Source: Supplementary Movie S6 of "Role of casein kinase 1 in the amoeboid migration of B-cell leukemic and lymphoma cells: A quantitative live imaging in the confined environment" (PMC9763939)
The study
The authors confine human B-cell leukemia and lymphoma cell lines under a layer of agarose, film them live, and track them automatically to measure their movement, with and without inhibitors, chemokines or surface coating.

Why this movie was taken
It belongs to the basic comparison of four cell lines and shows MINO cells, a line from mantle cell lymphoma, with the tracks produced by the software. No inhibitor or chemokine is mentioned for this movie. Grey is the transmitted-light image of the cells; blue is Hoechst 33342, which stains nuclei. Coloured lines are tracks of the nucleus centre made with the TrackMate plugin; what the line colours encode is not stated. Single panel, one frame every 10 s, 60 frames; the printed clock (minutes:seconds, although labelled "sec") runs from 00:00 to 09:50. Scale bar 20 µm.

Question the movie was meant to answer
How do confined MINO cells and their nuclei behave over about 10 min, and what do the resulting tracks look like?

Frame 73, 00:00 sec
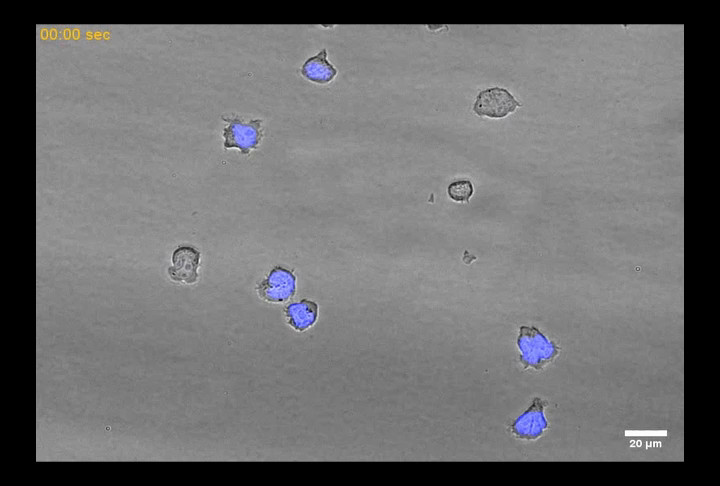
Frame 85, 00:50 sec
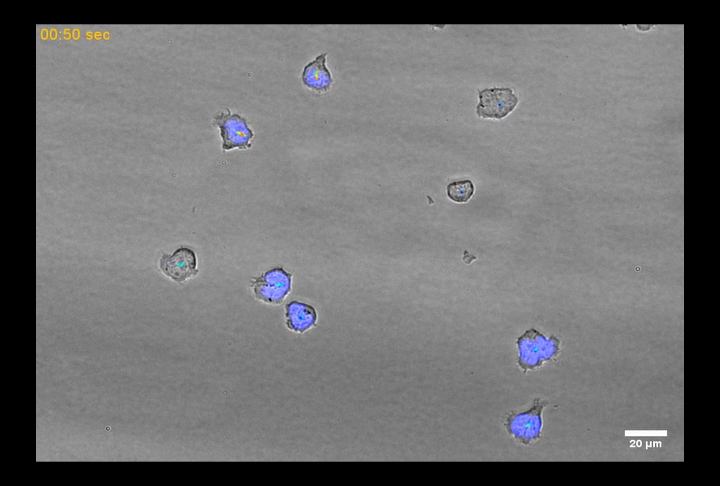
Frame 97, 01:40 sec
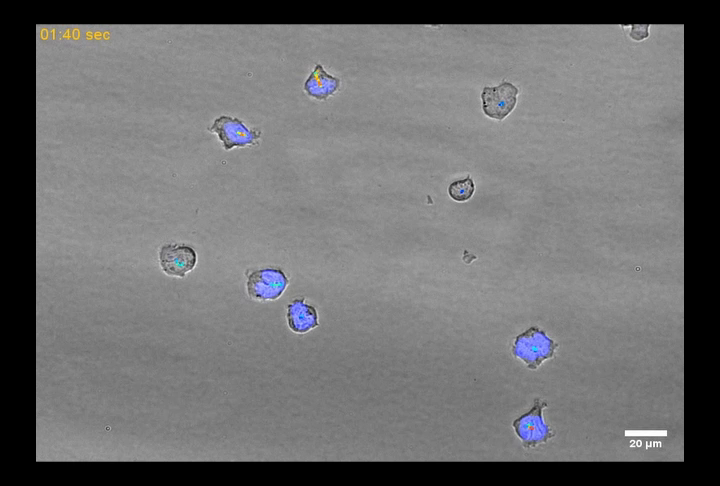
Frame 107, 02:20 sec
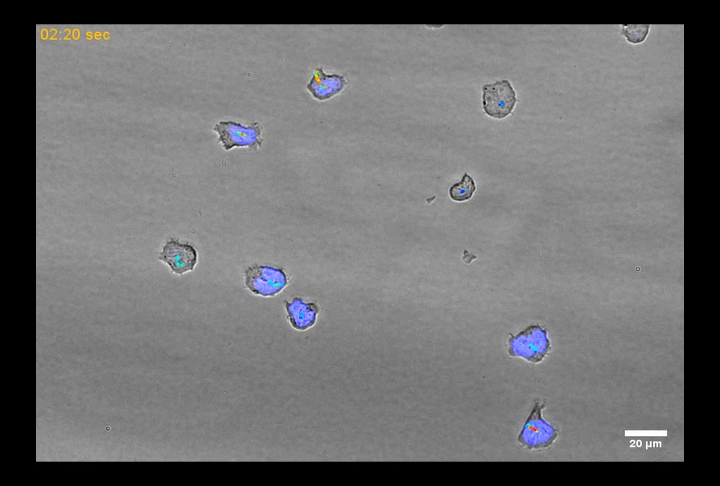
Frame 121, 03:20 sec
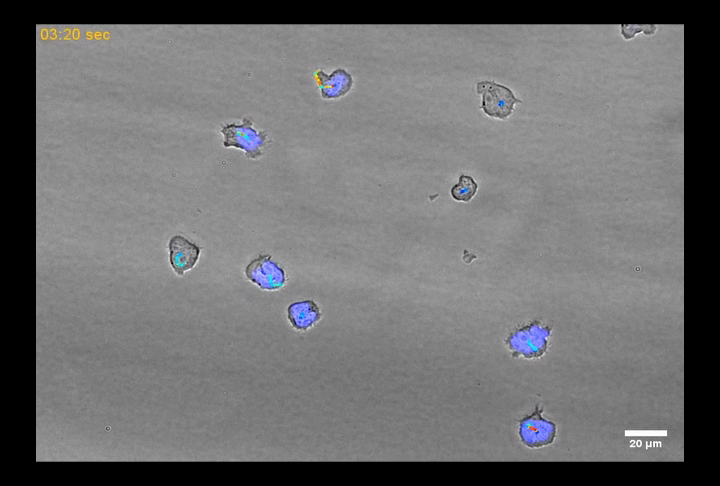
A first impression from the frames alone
The bottom cell may swing around one lasting anchor instead of freely reversing polarity. Seen: the tail tip stays within about 1-2 µm of one site from 00:00 to about 04:10, while the nucleus-filled body moves left, then right, then left beneath it. When the process collapses (about 04:40-05:10), a dark cytoplasmic corner remains near the same site. The cytoplasmic remnant is still close to it at 06:30, 07:50 and 09:10, after the body has moved on. The folded track is also gathered below and beside this region. Inference: a persistent adhesion or trapped membrane patch could act as a tether, so that cortical contraction recoils the body around it. That would make the 'migratory oscillation' partly a mechanical pendulum, which the earlier notes do not consider. Confined amoeboid cells are often described as weakly adhesive, so a minutes-long anchor would be notable.

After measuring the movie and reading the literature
Cell tail holds briefly; lasting pivot not supported
In one lymphoma cell the tail tip stays put for roughly four and a half minutes while the body swings, but it then leaves that spot and the body goes on reversing, as do two of four tailless neighbours, so the tail looks like an ordinary slow-to-detach rear rather than a lasting pivot.

MINO lymphoma cells under agarose stay near one place while bulging and reversing. The first reader proposed that the bottom cell swings about one lasting anchor. Nothing in this movie tests cause: there is no cut, contact image or non-adhesive control, and only one clearly anchored cell.

The early observation is real. With about 1 µm of drift removed, the tail tip wanders under 0.4 µm SD from 00:00 to 02:40 while the nucleus ranges over 5.6 by 4.5 µm. Sideways it holds until about 04:40, though its stem shortens about 3 µm and re-extends. The whole outline swings with the nucleus.

The later observation is wrong. From 04:40 the site is empty in all eight sampled images, and the rear lies about 6 µm away near 06:30 and 11-12 µm away from 07:40. The drawn track only records where the nucleus had been.

A single pendulum does not fit. The nucleus moves 4.1 µm radially as well as 5.9 µm around the tip, and fitted circles centre in the body. The cell turns sharply twice with the tip fixed and twice after it left. Two of four tailless cells in the field also turn sharply; two do not.

Several results cut the other way. Both tailed cells reverse and make the largest excursions; tailless reversals are smaller. The rear's distance plateaus again at 470-560 s, so a second temporary hold is possible, although over that stretch rear and nucleus wander about equally. And lamella asymmetry was followed by motion away from it, so I could not confirm that protrusions lead the swings. The second tailed cell's rear is not measurably fixed.

The likeliest account, about 70%, is a uropod-like tail that detaches slowly, overlying the oscillation the authors already report and attribute to protrusive activity. Temporary rear anchoring that biases swings remains about 20%. At population level, VCAM1 coating alone raised MINO maximum distance in one experiment (p 0.037) and not another (p 0.562); neither suggests that added adhesion pins them. Y27632 shortened MINO paths (p 0.007), consistent with a contractile contribution but not specific to a tail. Integrin adhesion is inferred: MINO is VLA4-positive and VLA-4 adhesiveness is rear-biased in T lymphocytes (PMC8058417).

What is left as new is small: one measured tip, its duration and its release. Tracking tips in many cells, with neck cutting or interference reflection, would decide the rest.

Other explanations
1. One lasting tether generating a pendulum over the whole movie: about 3%. For: fixed tip in phase 1. Against: site empty after 04:40, 4.1 µm radial motion, circle centres in the body.
2. Temporary rear anchors, perhaps one after another, that bias or limit swings without being their sole source: about 20%, not excluded. For: fixed tip to about 04:30, radial return 16.7 to 12.6 µm at 160-260 s, late plateau. Against: at 360-400 s the rear moves as much as the nucleus (SD 0.53/0.29 against 0.42/0.68 µm); over 470-590 s rear SD is 0.82/0.62 against 1.01/0.47, so the second anchor is not clearly fixed; this cell has the longest path (35.0 µm) of six.
3. Retraction of an unsupported lamella, independent of the tail: compatible with a check and with the best account; cannot be separated here.
4. Drift or overlay artefact: about 2%; drift about 1 µm and smooth, and excluding overlay pixels gives the same result. The drawn track is not evidence for an anchor.
5. The remaining 5%: trapping by debris or agarose rather than adhesion; not separable in transmitted light.

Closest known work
Nearest opened: PMC9763939 (source), same cells and oscillation, cause given as protrusive activity; left as new is only the tip measurement in one cell and its release. PMC8058417 (opened in passages): T-lymphocyte VLA-4 adhesiveness is greater at the rear, LFA-1 at the front; differs in cell type, ligand-coated surfaces, no swinging. Abstract openings only, not opened: PMC9630475 and PMC3808352 (uropod retraction defects in neutrophils), PMC10431918 (CD31 and uropod detachment), PMC7153896 (quasi-periodic reversals on microlanes). Six searches found no report of a lymphoid body swinging about a fixed tail; absence in titles and abstracts is weak evidence.

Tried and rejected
Arc about the tip: rejected. Lamella leading motion: came out negative at every zero or positive lag; its circular-shift null was not beaten. Second tailed cell: rear corner at 130-360 s has SD 0.97/0.70 µm against nucleus 1.09/0.50, so it does not repeat the fixed tip; its tracking is noisy and its rule changes at about 120 s. Overlay track as evidence: dropped. Late second anchor: suggestive plateau only.

